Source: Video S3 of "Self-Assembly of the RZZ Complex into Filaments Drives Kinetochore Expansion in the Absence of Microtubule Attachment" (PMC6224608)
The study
The authors use cultured human cells, early C. elegans embryos and purified proteins to study the Rod-Zw10-Zwilch (RZZ) complex, a component of the outer kinetochore, the structure on chromosomes that interacts with spindle microtubules. ROD-1 is the worm Rod subunit; its N-terminal end folds into a β-propeller domain.

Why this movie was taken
It is part of the test of what the β-propeller does. Several living early C. elegans embryos are in one field. They express, from an RNAi-resistant single-copy transgene under rod-1 regulatory sequences, mCherry::ROD-1 lacking the β-propeller (residues 373-2177 remain; also called Δ1-372), shown in green. Endogenous ROD-1 is depleted by rod-1(RNAi). GFP::histone H2B (chromosomes and nuclei) and GFP::γ-tubulin (centrosomes, i.e. spindle poles) are both shown in magenta. Colours are assigned: the mCherry signal is green and the GFP signal magenta. Single panel; frames are 10 s apart, with no clock printed. Scale bar 10 µm.

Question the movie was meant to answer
Without endogenous ROD-1, where is the truncated ROD-1 and how is it distributed over time, and how do nuclei and chromosomes behave as the cells divide?

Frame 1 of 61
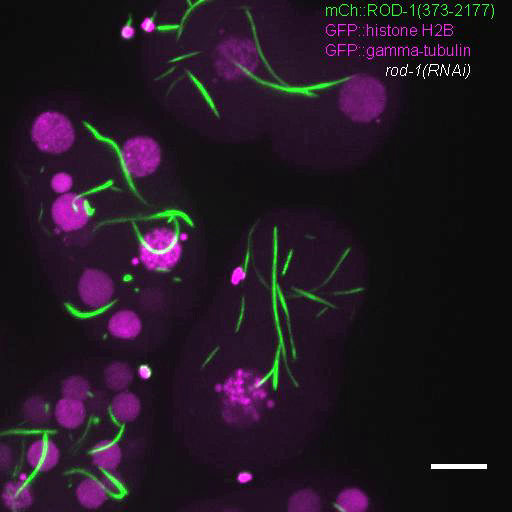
These are early *C. elegans* embryos at different stages, from one or a few cells to many, cycling quickly between interphase and mitosis. Normally ROD-1, with Zw10 and Zwilch, joins the outer kinetochore around prometaphase. There RZZ recruits Spindly and dynein, supports checkpoint signalling and helps chromosomes make proper microtubule attachments; in worms, kinetochores run along the whole chromosome. Here endogenous ROD-1 is depleted, so the embryos rely on a version lacking the β-propeller, the region that contacts Zwilch in the human complex. The test is where this protein goes and whether chromosomes still segregate.

The truncated ROD-1 has already assembled into long, often curved filaments or bundles, even in the zygote and beside smooth interphase nuclei, so assembly does not appear to need a mitotic kinetochore. In the study's recordings of GFP-tagged endogenous ROD-1, filaments appear only from the eight-cell stage, and the protein also marks interphase nuclei. Here the nuclei show no comparable diffuse signal. The propeller may normally restrain self-assembly: in human cells, phosphorylation near ROD's N-terminus promotes it (PMC10711656). Overlap with a nucleus does not prove a filament is inside.

Three sites show condensing chromosomes with γ-tubulin centrosomes beside them: the zygote, probably its joined pronuclei; a nucleus overlaid by a U-shaped filament; and one at the edge of the most advanced embryo. A small histone-positive body beside an interphase nucleus could be a micronucleus or a polar body. The compact bodies at embryo edges are probably polar bodies; several carry ROD-1 signal.

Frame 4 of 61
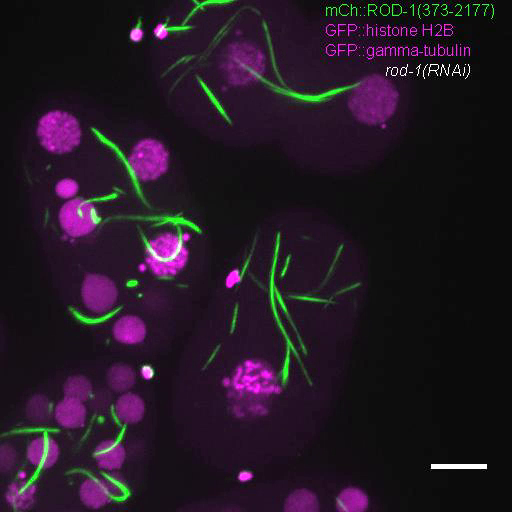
Chromosomes in several embryos are condensing toward division, while the truncated ROD-1 stays filamentous. In the zygote, the brighter histone signal resolves from clumps into short, thick rods, with a dimmer set next to it, probably the two apposed parental pronuclei. The γ-tubulin centrosomes lie at either side of the pair, which shifts about 2 µm toward the cell centre, as expected when microtubules and dynein centre the pronuclei, though some whole-embryo drift contributes.

In the multicellular embryo to its left, two neighbouring nuclei turn from finely textured to granular, suggesting entry into prophase, and the nucleus under the U-shaped filament condenses further. That filament stays in place, so it has not blocked condensation.

The filaments mostly flex and shift without disassembling. The forked end by the zygote's pronuclei closes into a single end, consistent with side-by-side bundling, although rotation out of the focal plane could look similar. No clear kinetochore signal is visible yet.

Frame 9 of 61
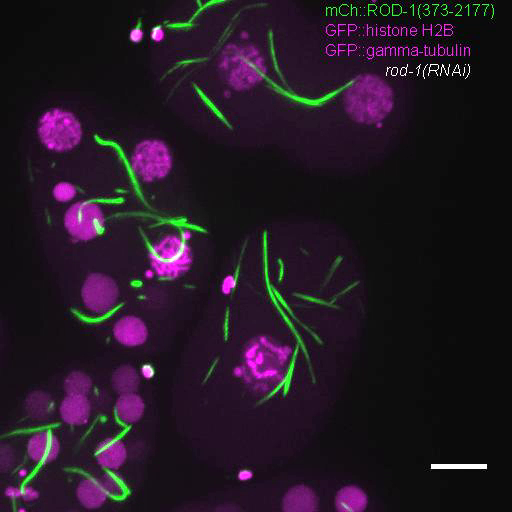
Several embryos advance through mitotic entry in these 50 seconds, and the truncated ROD-1 remains filamentous throughout. In the zygote, the pronuclear complex moves about 4–5 µm toward the cell centre while the centrosome axis tilts. The nearby polar body does not share this motion, so it is more than drift and is probably dynein-driven centration and rotation. The chromosomes are now distinct, thick rods around the pronuclear rim.

In the most advanced multicellular embryo, a condensed nucleus at its edge becomes a compact bar between two centrosomes late in the interval, so chromosomes can gather into a plate-like array. In the two-cell embryo, the probable AB nucleus condenses ahead of its sister, as AB normally does. Chromosomes under the U-shaped filament resolve into threads.

No kinetochore signal is evident on the bar or the rods; the rods may be too early to recruit it. The zygote filament's end has splayed again, so its earlier closure was not stable bundling.

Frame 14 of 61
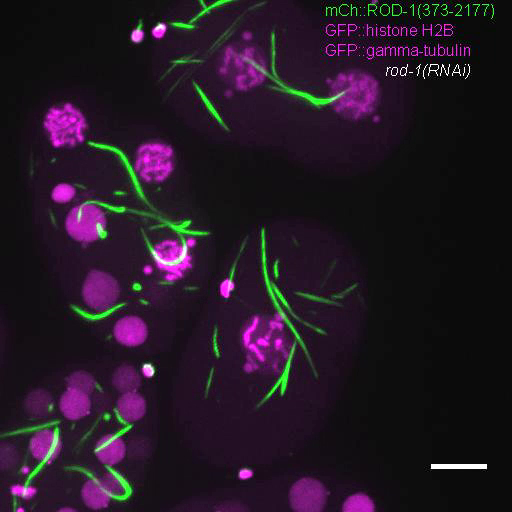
Mitotic entry spreads through the embryos while the truncated ROD-1 filaments persist. In the zygote, the pronuclear complex advances roughly another 4 µm toward the cell centre and its centrosome axis turns closer to the embryo's long axis, as expected of cortical dynein pulling on astral microtubules. Its rods remain scattered in histone haze, suggesting the nuclear envelope has not fully opened.

In the two-cell embryo, AB's chromosomes resolve into rods while P1's are only becoming granular. P1's nucleus shifts about 2–3 µm toward AB, probably as its centrosome pair rotates, and comes under a filament tip.

In the multicellular embryo, two nuclei progress to threads. Beneath the U-shaped filament, the chromosomes draw closer together between the centrosomes, perhaps at envelope breakdown. Nearby, one filament end swings onto another, suggesting alignment or just overlap in projection.

The earlier chromosome bar remains unsplit, with no distinct ROD-1 signal along it. Either filaments sequester the protein or recruitment fails; the timing of checkpoint release is not yet informative.

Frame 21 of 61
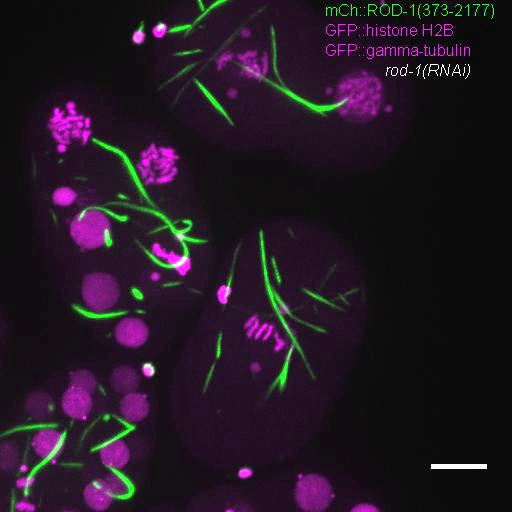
Several cells cross from prophase into open mitosis, and one begins anaphase, without the truncated ROD-1 leaving its filaments. In the zygote, the histone haze around the rods disappears about midway, marking nuclear envelope breakdown, and within roughly 40-50 s the rods collect into a row between the two centrosomes. Spindle microtubules can therefore still capture and gather chromosomes. Many rods remain tilted toward the spindle axis, so orientation of these holocentric kinetochores is probably unfinished.

The chromosomes under the U-shaped filament also compact into a plate while the filament stays intact around them. AB's chromosomes cluster similarly, with one group lying apart, while P1 remains in prophase.

In the most advanced embryo, the earlier bar has split into two masses about 4 µm apart: sisters can separate, though fidelity is unresolved. The zygote's rods still show no distinct ROD-1 signal at a stage when kinetochores normally recruit it, strengthening the case for failed or very weak recruitment.

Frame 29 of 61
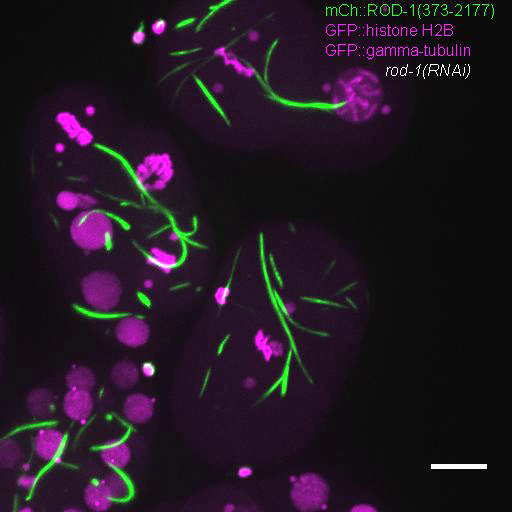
Several cells complete the step from scattered chromosomes to metaphase plates over these 80 s, so spindles can align chromosomes with little or no visible ROD-1 on them. In AB, the separate group becomes one end of a single plate. In the multicellular embryo, one rod cluster compacts into a bar perpendicular to its centrosome axis, while its neighbour opens into a ring, probably prometaphase chromosomes around a spindle viewed end-on. P1 remains in prophase, with thicker threads.

The zygote looks less orderly: its row of rods collapses into an irregular cluster beside a dimmer mass, perhaps the other parental set, while its centrosomes move from about 12 to 15 µm apart. In rod-1(RNAi) zygotes, the poles likewise separate too early because attachments are slow to bear load against cortical pulling (PMC5818066). The same weakness is therefore the likely explanation here, which would mean the truncated protein does not fully replace ROD-1.

Truncated ROD-1 remains in filaments. Its overlap with the plate under the U-shaped filament follows the filament, not the chromosomes. ROD-1 normally declines on aligning chromosomes, to about 30% of peak by anaphase onset (PMC5818066), so the unlabelled prometaphase ring is the stronger evidence for poor recruitment.

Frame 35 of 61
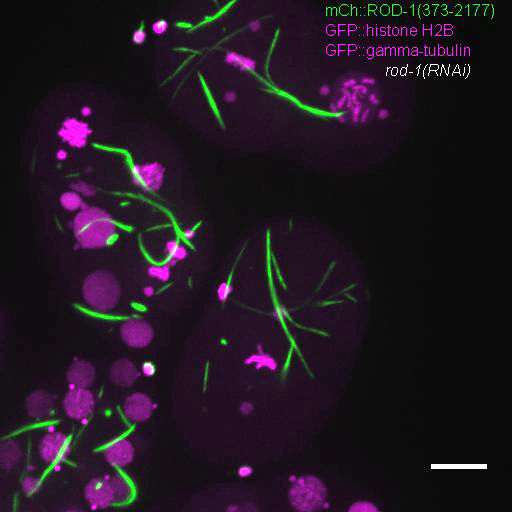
Over these 60 s, the chromosomes under the U-shaped filament enter anaphase. Their plate parts into two masses about 5 µm apart on either side of the filament's curve, while the poles separate from about 9.5 to 13 µm, so this large assembly does not prevent division.

The zygote's chromosomes gather into a bowed, uneven plate with one arm pointing poleward. Its poles move from about 15 to 18 µm apart although the chromosomes remain a single mass. That strengthens the suggestion of weak attachments, but onset of anaphase elongation is also possible. AB's plate tightens. P1's nuclear envelope breaks down late in the interval: the haze fades and distinct rods spread out, with no ROD-1 on them yet.

In the multicellular embryo, the prometaphase ring fills in, while the bar in the neighbouring cell first shows a central hole, as a tilted plate would, then broadens; spindle tilt or early separation could explain that. A dimmer histone band near the small compact body splits into two, probably a fourth dividing cell below the focal plane. With the other three, this suggests that sister lineages are dividing in near-synchrony despite the filaments.

Filaments bend and shift as spindles move but persist through anaphase, with no visible transfer to kinetochores.

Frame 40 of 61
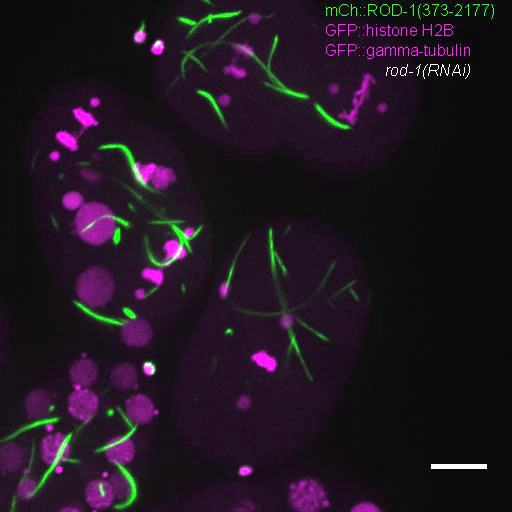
Anaphase begins in several cells while the truncated ROD-1 stays filamentous, and at least two separations look imperfect. In the multicellular embryo, the broadened plate splits within about 10 s into two masses, now about 5 µm apart, with a thin histone strand still between them. This is probably a chromatin bridge, as expected when holocentric chromosomes attach to both poles. The neighbouring former ring becomes two overlapping lobes, probably anaphase on a spindle tilted toward the viewer. The masses at the U-shaped filament move farther apart. AB's plate divides too, and a histone strand links its two masses.

P1's scattered rods gather into an uneven row within about 50 s, still without distinct ROD-1, further evidence for poor kinetochore recruitment. The long filament between AB and P1 now has a gap, through breakage or parting of two abutting filaments.

The zygote's poleward arm is drawn into a compact plate, while its poles move back from about 18 to 16.5 µm apart. That argues against anaphase elongation and suggests late alignment as attachments strengthen; rod-1(RNAi) zygotes also show such a recovery before anaphase (PMC5818066), although spindle tilt could contribute.

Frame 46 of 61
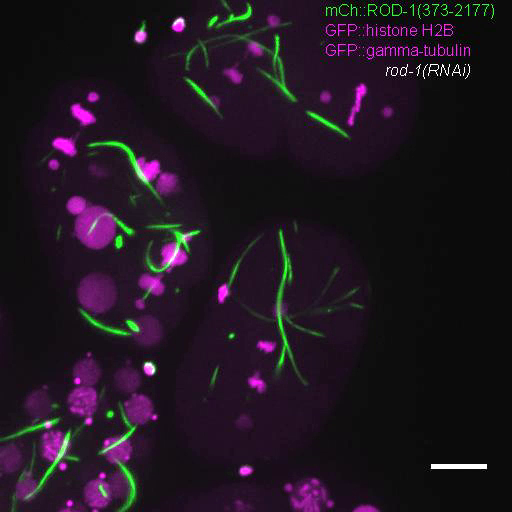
The zygote releases its sister chromatids within 10 s of the last note: the compact plate splits into two parallel masses, now about 7 µm apart, while the poles spread from about 16.5 to 21 µm. This is true spindle elongation, unlike the earlier widening before separation. For the first 20–30 s the posterior mass trails chromatin toward its sister, then the gap clears, so any linkage here is brief.

AB's masses also move apart; the strand between them stays clear for about 30 s and has gone by the end, leaving short tails. In the multicellular embryo, the earlier strand thins but can still be traced, so it has lasted about a minute and a half since separation began, and the overlapping lobes are now separate masses. These probable bridges thus seem to be stretched and resolved or broken rather than halting anaphase. P1's row tightens into a narrow plate, still without distinct ROD-1. Nuclei in neighbouring older embryos condense as their centrosomes grow brighter.

Truncated ROD-1 remains filamentous through anaphase. Filaments converging near the zygote's anterior pole bend as it moves, possibly coupled to astral microtubules. The AB–P1 gap widens near their boundary, favouring two filaments in separate cells over breakage.

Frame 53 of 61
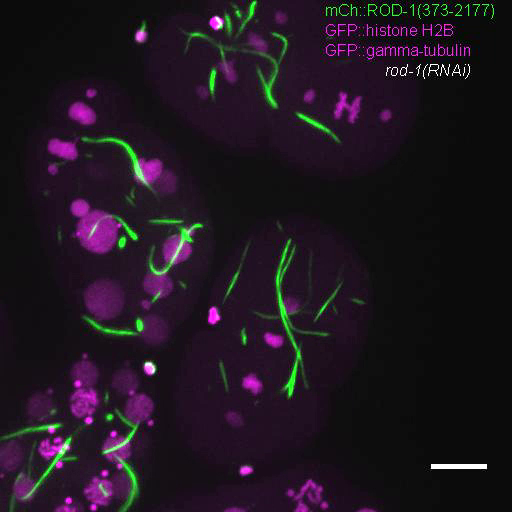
P1 holds its narrow plate for about 50 s, then sister chromatids separate within 10–20 s. They form two ragged masses about 2.5 µm apart while the poles spread from about 11.5 to 14 µm. A histone-positive link still joins the masses, probably a chromatin bridge from merotelic attachment, although late-resolving sister arms could look the same this early. P1 reached anaphase roughly 3 min after envelope breakdown with no distinct ROD-1 on its chromosomes.

The zygote's chromatin masses move to about 9 µm apart. Its outline begins to indent between them and the nearby polar body travels toward that site, consistent with furrowing and cortical flow.

In the multicellular embryo, the daughters at the U-shaped filament swell into smooth, rounded nuclei, so envelopes are probably reforming while the filament still overlies one of them. Meanwhile two older embryos resolve distinct chromosomes, without ROD-1 on them. The filaments thus persist from mitotic entry through exit; the zygote's main bundle visibly splays into two strands at one end.

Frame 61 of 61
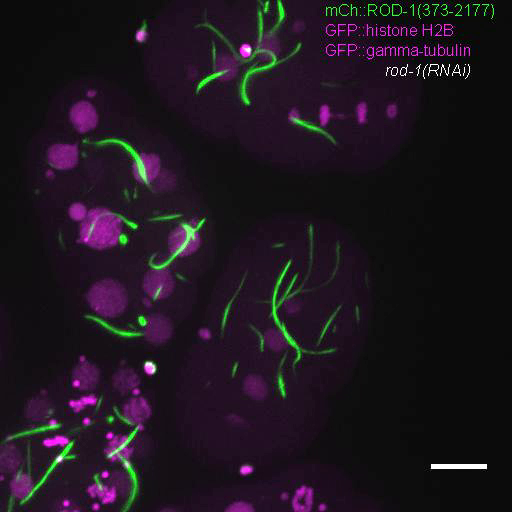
P1's anaphase carries a chromatin bridge: its sister masses move from about 2.5 to 7 µm apart and the poles spread from about 14 to 17 µm, while a thin histone strand between them persists and is still traceable at the end. This favours merotelic attachment over merely late-resolving arms, and rod-1(RNAi) zygotes often show such bridges (PMC5818066). One end of P1's filament comes to lie at its anterior centrosome, and filaments also reach some spindle poles in the older embryo.

The zygote exits mitosis. Its two masses swell into smooth, dimmer nuclei about 9 µm apart, so division proceeds. Its main ROD-1 bundle hooks at one end, then parts between the daughter nuclei, where the furrow should pass, so ingression probably severs it or pulls its strands apart. AB's filaments are also swept together as the polar body moves inward, probably with its furrow.

In the older embryo, chromosomes gather into two plates; in a neighbouring embryo they form a prometaphase ring. None shows distinct ROD-1. Truncated ROD-1 thus stays filamentous throughout, and chromosomes align and separate, but not always cleanly.

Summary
RZZ normally docks on outer kinetochores in prometaphase, recruiting Spindly and dynein and supporting checkpoint signalling. Here, truncated ROD-1 was already filamentous at 0 s, including in interphase cells, and remained so through mitosis.

The zygote's pronuclear complex centred while its chromosomes condensed (0–130 s). Its envelope broke down at roughly 160–170 s, an irregular chromosome mass slowly aligned, and sister chromatids separated at about 400 s. By 600 s it had two smooth daughter nuclei, and its main filament bundle had parted between them. AB aligned by 280 s and entered anaphase at about 360 s with a transient chromatin strand. P1 broke down its envelope by about 340–350 s, held a plate at 450 s, and entered anaphase near 510 s with a persistent strand. In the multicellular embryo, chromosomes under a U-shaped filament divided around 300–340 s and re-formed nuclei while it persisted; a neighbouring cell divided at about 350 s with a strand lasting some 100 s. Filaments bent, shifted and parted, but showed no wholesale dissolution or visible transfer to chromosomes.

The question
The movie answers localization clearly: detectable truncated ROD-1 is in long, often curved filaments beside or overlapping nuclei, from interphase through mitotic exit (frames 1, 14, 29, 46, 61). No distinct kinetochore signal appears, including on prometaphase chromosomes (zygote, frame 21; ring, frame 29; P1, frame 40): the faint signal there, as over interphase nuclei, is no more than expected from overlap with the histone channel. In the study's recordings of GFP-tagged endogenous ROD-1, two-cell nuclei and prometaphase chromosomes are clearly labelled, and filaments appear only from the eight-cell stage. Weak recruitment below detection remains possible.

It answers chromosome behaviour partly. Chromosomes condense, align and separate, and nuclei re-form, but frames 40, 43, 53 and 61 show probable bridges. Depleting ROD-1 alone gives anaphase bridges in a large minority of zygotes (8 of 20; PMC5818066), so the errors fit a truncated protein that does not replace ROD-1. The zygote took about 230–240 s from envelope breakdown to anaphase, against about 200 s in published controls (PMC5818066), but one embryo cannot establish a delay. Without a full-length mCherry control at matched expression, the filaments cannot be assigned to propeller loss alone, and checkpoint function was not tested.

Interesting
1. Filaments concentrate in the zygote's anterior half, with about two to four times more filament area there in early and late frames (1, 14, 21, 46, 61), and AB holds about three to four times more than P1 (frames 1, 46, 61). Several polar bodies also carry ROD-1 signal, so assembly may date from meiosis, near the anterior. Cell polarity or cytoplasmic flow could also bias inheritance. Moderately sure of the pattern, unsure of the cause; image full volumes from meiosis onward, with and without PAR-3 depletion.

2. Filaments often reach spindle poles: they converge and bend at the zygote's anterior pole (frames 40, 46), and P1's filament end comes to its anterior centrosome between frames 53 and 61. In the study's recording of endogenous GFP::ROD-1, filaments likewise gather on the poleward sides of the chromosomes. They may bind dynein through Spindly and be pulled along microtubules, though projection in such crowded cells or flow could mimic this. Moderate confidence; deplete Spindly, inhibit dynein acutely, or depolymerize microtubules.

3. The zygote's poles widened from 12 to 18 µm before anaphase, then shortened to 16.5 µm as its plate compacted (frames 21–40). This matches the premature pole separation and later recovery reported for rod-1(RNAi), where load-bearing attachments form late (PMC5818066), but the recovery here began only about 170–180 s after envelope breakdown and spindle tilt might contribute. Moderate confidence; measure pole distance in three dimensions against full-length rescue and rod-1(RNAi) alone.

